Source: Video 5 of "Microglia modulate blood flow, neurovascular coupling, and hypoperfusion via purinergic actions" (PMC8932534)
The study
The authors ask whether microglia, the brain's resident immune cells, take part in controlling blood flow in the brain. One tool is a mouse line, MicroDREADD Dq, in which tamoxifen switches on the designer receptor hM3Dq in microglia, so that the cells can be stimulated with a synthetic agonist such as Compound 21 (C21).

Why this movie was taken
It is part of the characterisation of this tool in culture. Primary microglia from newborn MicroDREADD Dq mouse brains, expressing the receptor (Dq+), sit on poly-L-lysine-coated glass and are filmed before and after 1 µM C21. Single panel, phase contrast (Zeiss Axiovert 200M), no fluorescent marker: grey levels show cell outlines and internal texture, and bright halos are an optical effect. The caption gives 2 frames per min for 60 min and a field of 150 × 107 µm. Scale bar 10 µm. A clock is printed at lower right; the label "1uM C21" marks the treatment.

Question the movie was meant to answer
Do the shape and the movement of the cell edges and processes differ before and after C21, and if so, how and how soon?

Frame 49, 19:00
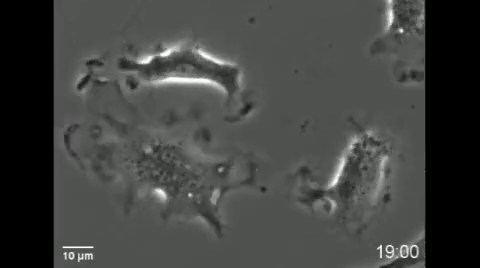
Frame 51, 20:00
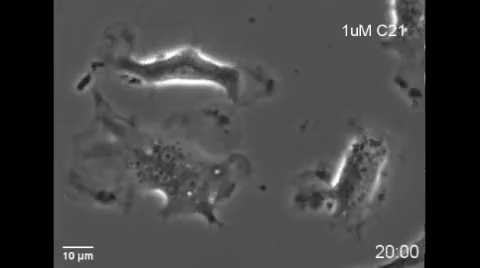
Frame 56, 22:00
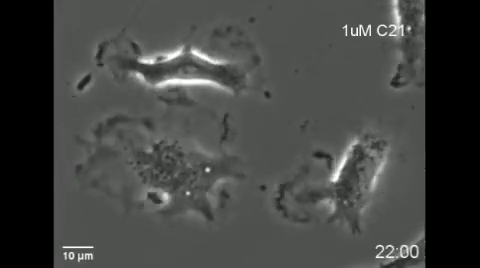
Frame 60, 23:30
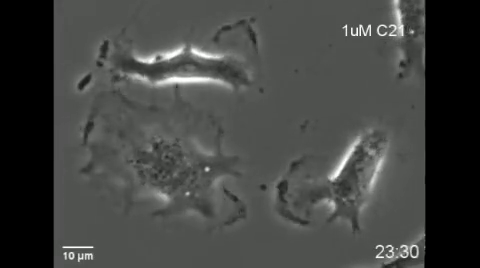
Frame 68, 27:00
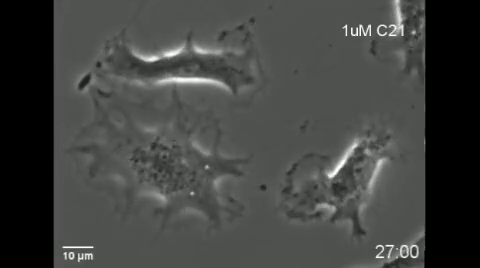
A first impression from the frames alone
Edge turnover stops in a delayed, shared step about 3 minutes after C21, with no preceding burst. Frames and earlier edge measurements: the cells ruffle at their resting pace from the label at 19:30 to about 22:30. Cells lying well apart then slow together, and by 25:00 turnover is about a quarter of baseline. Known: Gq calcium release usually takes seconds, and the companion recording peaks within about 15 s. Inference: the edges follow a slower step than the calcium spike, such as falling PIP2, PKC or Rho output, or Rac inactivation. A switch-like brake without an initial ruffling burst is unexpected, because PKC activation promotes ruffling in macrophages. The label may not mark the exact arrival of drug, and no vehicle control is shown.

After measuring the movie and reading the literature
Microglia stop ruffling minutes after drug, not instantly
In one movie of cultured mouse microglia, 4 of 4 cells kept rippling their edges for about three minutes after a designer-receptor drug was marked and then largely stopped together; in a companion movie none of 3 cells stopped at the calcium spike itself, although only 1 of those 3 kept its full activity for the next 100 seconds.

First, what is missing: no motility movie of vehicle-treated or receptor-negative cells, no marker of drug arrival in Video 5, and no manipulation of any pathway. Cause and mechanism are therefore untested.

Cultured microglia constantly raise and fold back thin ruffles. In Video 5, 4 of 4 cells largely stop doing so: edge activity is 0.05-0.32 of baseline at 25:00, five and a half minutes after the label, and stays low. The fall starts at 22:30 in 3 of 4 cells and at 21:00 in the right-hand one. Before it, 2 of 4 cells are within their normal range, the arched cell is above it and the right-hand cell below; both shifts began before the label. Outline turnover agrees less sharply, and puts the field-edge cell at half baseline already. Steady background and debris exclude an imaging jump.

Three minutes could be slow mixing, as perfusion was optional. Video 4 gives an internal clock: 3 of 3 cells raise calcium signal at 128-136 s. None of the 3 arrests then. At 184-240 s they keep 0.54, 0.63 and 1.45 of pre-drug activity, and by 300-360 s 0.29, 0.16 and 0.64. The field average half-drops at 236-264 s in 23 of 24 settings, some 100-130 s after calcium onset. So part of the delay probably lies inside the cell.

This is not a clean step. Only 1 of 3 cells held full activity to 240 s. Of 6 boxes, 2 declined from the spike and 1 was still active at 10 min. Outline turnover dips early, recovers, then falls by only about 45 %. The baseline is under a minute and it is one field. 'No burst' is insecure too: 3 of 6 boxes rise after calcium, and cells spread slightly into gaps.

Inference: the first calcium peak is not itself the stop signal; something later or accumulating is. PIP2, PKC, Rho, Rac and the sustained second calcium phase all remain possible, as does ruffles simply completing their cycle.

The source paper reports arrest 'within a few minutes', and its CNO kymogram, one trace, shows motion outlasting the arrow by one to two minutes. Thrombin similarly lowers endothelial lamellipodia, and Piezo1 calcium entry blocks EGF ruffles. What is left as new is the offset from calcium, in three cells of one field. The decisive test is calcium and edge imaging at 1-2 s with dyed agonist, in receptor-positive and receptor-negative cells.

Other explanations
1. Slow delivery or an early label makes most of the 3-min wait in Video 5. About 25 %. For: perfusion was optional, Fig. S2a calcium starts tens of seconds after the bar, 2 of 6 boxes in Video 4 decline from the spike. Against: 0 of 3 Video 4 cells arrest at the spike. Delivery may account for some of the delay in any case.
2. Edges follow the sustained second calcium phase; a subtype of the best explanation, not separable here. For: broad second hump near 5 min, 'biphasic' response in Fig. S2. Against: the hump is still high when edges are low.
3. Solution-change, temperature or light effect. About 15 %. For: no motility control; Fig. 4b and S2a test receptor-negative cells for calcium only. Against: CNO kymogram (Fig. 4c) and both C21 movies agree.
4. Imaging or splice artefact. Under 3 %. Against: steady background and debris, 4 of 4 cells over the same minutes.
5. A brief early protrusive burst exists. About 30 %, as an addition. For: 3 of 6 Video 4 boxes rise above 1.2 after calcium and gaps shrink from 0.289 to 0.249. Against: the field average does not rise, and Video 5 shows none clearly after the label.

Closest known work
Nearest: PMC8932534 (the source, opened): same cells, same arrest, 'within a few minutes', with the delay visible in Fig. 4c. Left as new: only the offset between calcium and edge arrest, from one field.
PMC4320108 (opened, passages): thrombin rapidly lowers lamellipodia protrusion frequency in endothelial cells, with Rac1/RhoA measured. Same: receptor agonist lowers protrusions within minutes. Differs: cell type, receptor coupling to more than Gq (established knowledge), no calcium timing in what I read.
PMC9012786 (opened, passages): Piezo1 calcium entry blocks EGF ruffles through KCa3.1 and Rac1; ionomycin, not Yoda1, removes the PIP2 sensor. Differs: A431 cells, channel, block of induced ruffles.
PMC5627487 (opened, passages): Gi receptor GPR84 induces microglial ruffling at 2 min; opposite sign.
PMC8069983, PMC13451549 (opened, passages): microglial Gq-DREADD, no live ruffling timing in the passages.
PMC11974816 (abstract opening only): TRPV4 calcium and lamellipodia.

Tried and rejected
Repeated frames as the cause: removed, step remains. Illumination, focus or debris change at 22:30: none. A drug-triggered burst in the arched cell: the rise precedes the label. Raw green-channel difference in Video 4: too noisy; smoothed multi-frame differences used. Codec change as the cause of the Video 4 drop: picture detail is 1.64-1.69 from 192 to 448 s; it is higher at 128-160 s (about 3.1), when the label is on and partly inside the mask, and the first minute was excluded. 'Shared step' in Video 4: rejected, boxes differ. First Video 4 region script failed and was rerun.

